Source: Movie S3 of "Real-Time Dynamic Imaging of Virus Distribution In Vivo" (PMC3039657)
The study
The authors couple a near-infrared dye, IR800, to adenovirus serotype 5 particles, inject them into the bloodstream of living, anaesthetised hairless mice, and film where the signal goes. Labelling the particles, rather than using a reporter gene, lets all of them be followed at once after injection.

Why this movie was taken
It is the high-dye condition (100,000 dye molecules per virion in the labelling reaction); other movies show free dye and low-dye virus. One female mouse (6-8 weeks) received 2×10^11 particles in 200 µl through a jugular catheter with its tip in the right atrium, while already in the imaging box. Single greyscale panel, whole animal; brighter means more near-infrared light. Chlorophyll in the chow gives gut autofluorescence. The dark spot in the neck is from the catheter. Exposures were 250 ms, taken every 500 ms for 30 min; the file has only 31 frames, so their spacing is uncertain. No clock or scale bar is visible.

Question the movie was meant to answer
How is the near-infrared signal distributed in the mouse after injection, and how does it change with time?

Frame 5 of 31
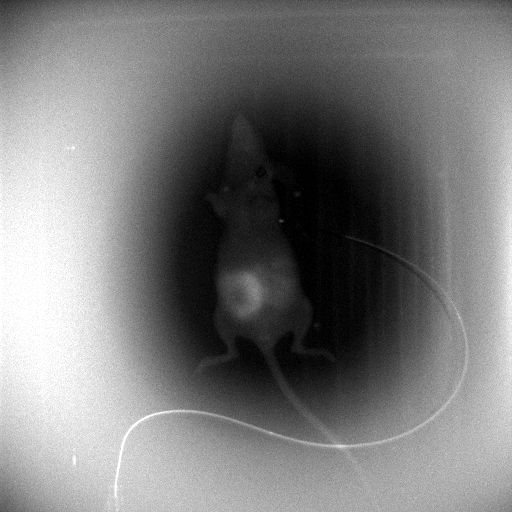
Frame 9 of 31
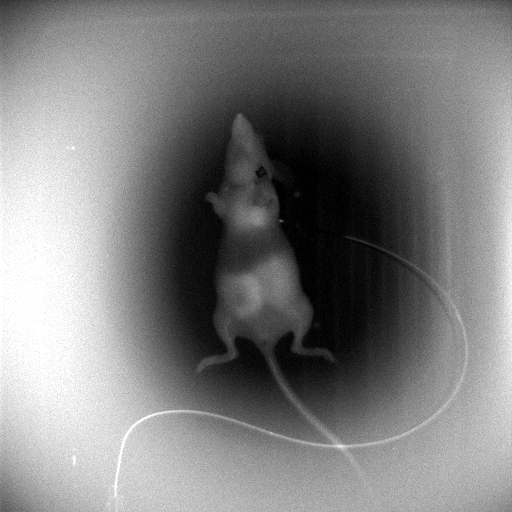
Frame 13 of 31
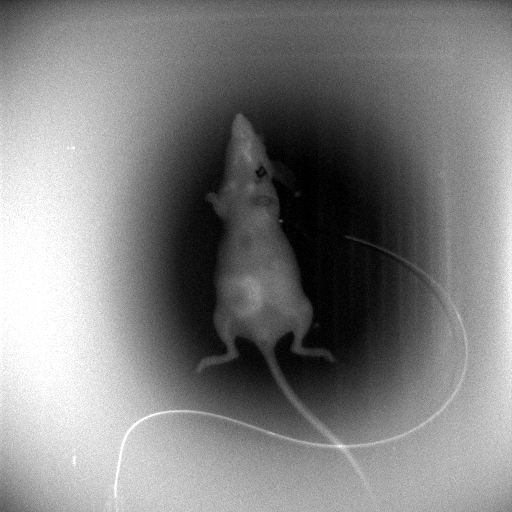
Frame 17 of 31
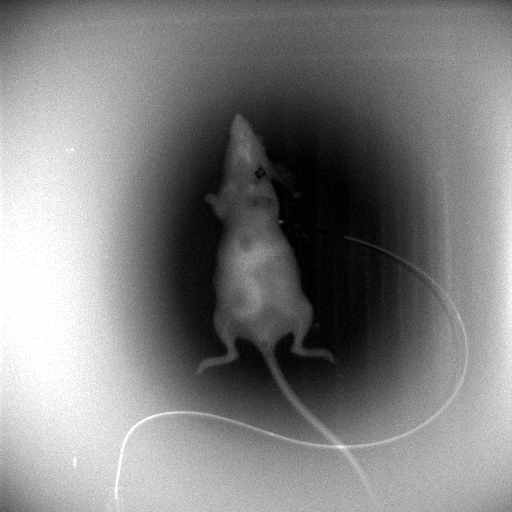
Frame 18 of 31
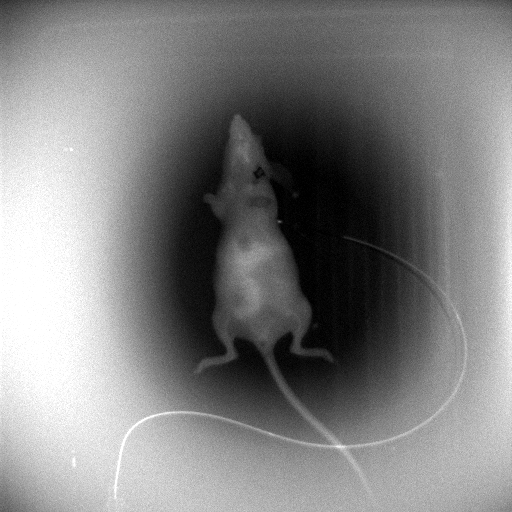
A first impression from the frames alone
One anatomical border inverts its contrast: bowel fills at once, liver stays dark for several frames, then becomes the brighter side. From frame 7 the bowel brightens along with the head, ending at a sharp oblique edge, while the liver band beyond it stays dark through frame 12. By about frame 17 a similarly placed edge is the lower margin of the bright liver. Established: gut blood drains into the portal vein within seconds and the hepatic artery fills with the other arteries, so blood-borne dye should reach the liver soon after the gut. Inference: if early frames are spaced by more than a second or so, portal transit cannot explain the lag. Liver absorption may hide dye at blood level until cellular capture concentrates it, so late filling would mark the change from blood filling to retention. Note 3 rejected absorption alone, but absorption plus accumulation remains open. The summary reports similar late filling with free dye, which favours a cause not specific to virus.

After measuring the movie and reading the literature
Liver fills seconds after the gut
In all three filmed mice the gut lit up before the liver, by about three to four seconds, which fits blood having to pass through the gut and spleen to reach the liver, although the vein that carries it was never seen.

What could not be tested comes first. The portal vein was never seen, no animal had portal flow blocked or the liver exposed, and there is one mouse per condition.

What is seen is solid. In the high-dye mouse, bowel, thigh and head brighten together, half-risen at frames 7.8-8.1, while liver is half-risen at 13.0. Contrast across the oblique margin goes from +38 grey levels at frame 10 to -12 at 13 and -97 at 31. The lag is present in 3 of 3 mice: 5.2 frames with high-dye virus, 5.8 with free dye, 3.8 with low-dye virus. It survives 300 random region placements per movie, positive in at least 99.7%. Its size varies with definition, from 4.0 to 6.8 frames in the high-dye mouse. The visible inversion of the border is clear in 2 of 3.

The reader's argument turned on unknown frame spacing. Fig 3 labels and Fig 5A points match every fifth frame at 0.75 s, though 0.55-0.6 s with an offset fits the high-dye curve as well. Either way the lag is about 2-4 s, meeting the reader's own refuting condition.

The idea that absorption hides blood dye until cells concentrate it is poorly supported. Free dye, with no detectable retention (0-13% at frame 31), fills the liver just as late and ends brighter than thigh or spleen. Fixed absorption can dim a signal but not delay it. A delayed blood term improves the fit in 3 of 3 mice. Portal filling through gut and spleen is the likeliest cause, by inference from anatomy.

Measurements against me: undelayed blood plus retention still gives R2 0.95-0.99, and serial correlation inflates the AIC gaps. The longest lag is in free dye, so leak into liver tissue may contribute. I also withdraw a cleaner claim, that the first liver rise is nearly all blood filling: in the high-dye mouse the retained share is already 17-44% at frame 15 and 28-63% at frame 18, depending on the blood proxy.

The paper reports the event, reduced liver signal by 7 s and increased by 11.25 s, and plots it in Figs 3 and 5A, giving size and light absorbance as the reason. The gut curve as portal input is already used in mouse PET (PMC4469683). What remains is a few-second lag counted in three mice and a probable correction of the paper's reason: ordinary physiology, low interest.

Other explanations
1) Absorption hides blood dye until capture concentrates it (first reader): about 8%. For: liver absorbs light, virus accumulates, and undelayed blood plus retention gives R2 0.988 in the high-dye mouse. Against: fixed absorption scales but does not delay; unretained free dye is bright in liver, ending 1.8x thigh and 1.25x spleen, yet fills as late. 2) The paper's reason, liver 'size and higher light absorbance': about 7% as main cause of the timing; probably deepens the dark stage. 3) Slow leak into liver interstitium: about 10% as main cause; fits the longer free-dye lag, less so the roughly 100 nm virus; not separable here. 4) Display, motion, splice, saturation: <2%. 5) Different early and late borders (stomach/spleen vs liver): possible by up to about 8 px, but fixed liver and bowel regions also swap rank.

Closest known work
Nearest opened: PMC3039657 (source), which describes and plots the same event but attributes it to size and absorbance. Next: PMC4469683 (opened), mouse FDG PET using the gut curve as portal input to the liver; same principle, 15 s frames, no seconds-scale lag. PMC5909364 (opened at passages): ICG photoacoustic curves peaking within about 30 s; gut-liver order not found there. PMC8682902 (opened at passages): rat liver perfusion, no arrival lag found. PMC5390945 (abstract only): arterial and portal delays in human liver MRI. PMC2575798 and PMC3107273 could not be opened. Left as new: only a lag value in three mice and a correction of the paper's reason. Portal-phase enhancement is textbook radiology.

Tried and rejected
My first draft said the first liver rise is mainly blood filling, not capture, ending at frames 17-18. The decomposition does not support that cleanly (retained share 28-63% at frame 18), so it is withdrawn. 'Free dye lacks the late ramp' is narrowed: liver still climbs 3.9/frame over frames 20-31 and flattens only at 27-31 (0.57/frame), while high-dye keeps rising at 3.2/frame. Undelayed blood plus retention: R2 0.95-0.99, worse than delayed blood. Lagged retention without blood filling: R2 up to 0.996 in one high-dye region, still worse. Blood alone for high-dye virus: R2 0.982 (thigh) to 0.995 (head) but needs a 13-14 frame lag. First kinetic script failed and was rerun.

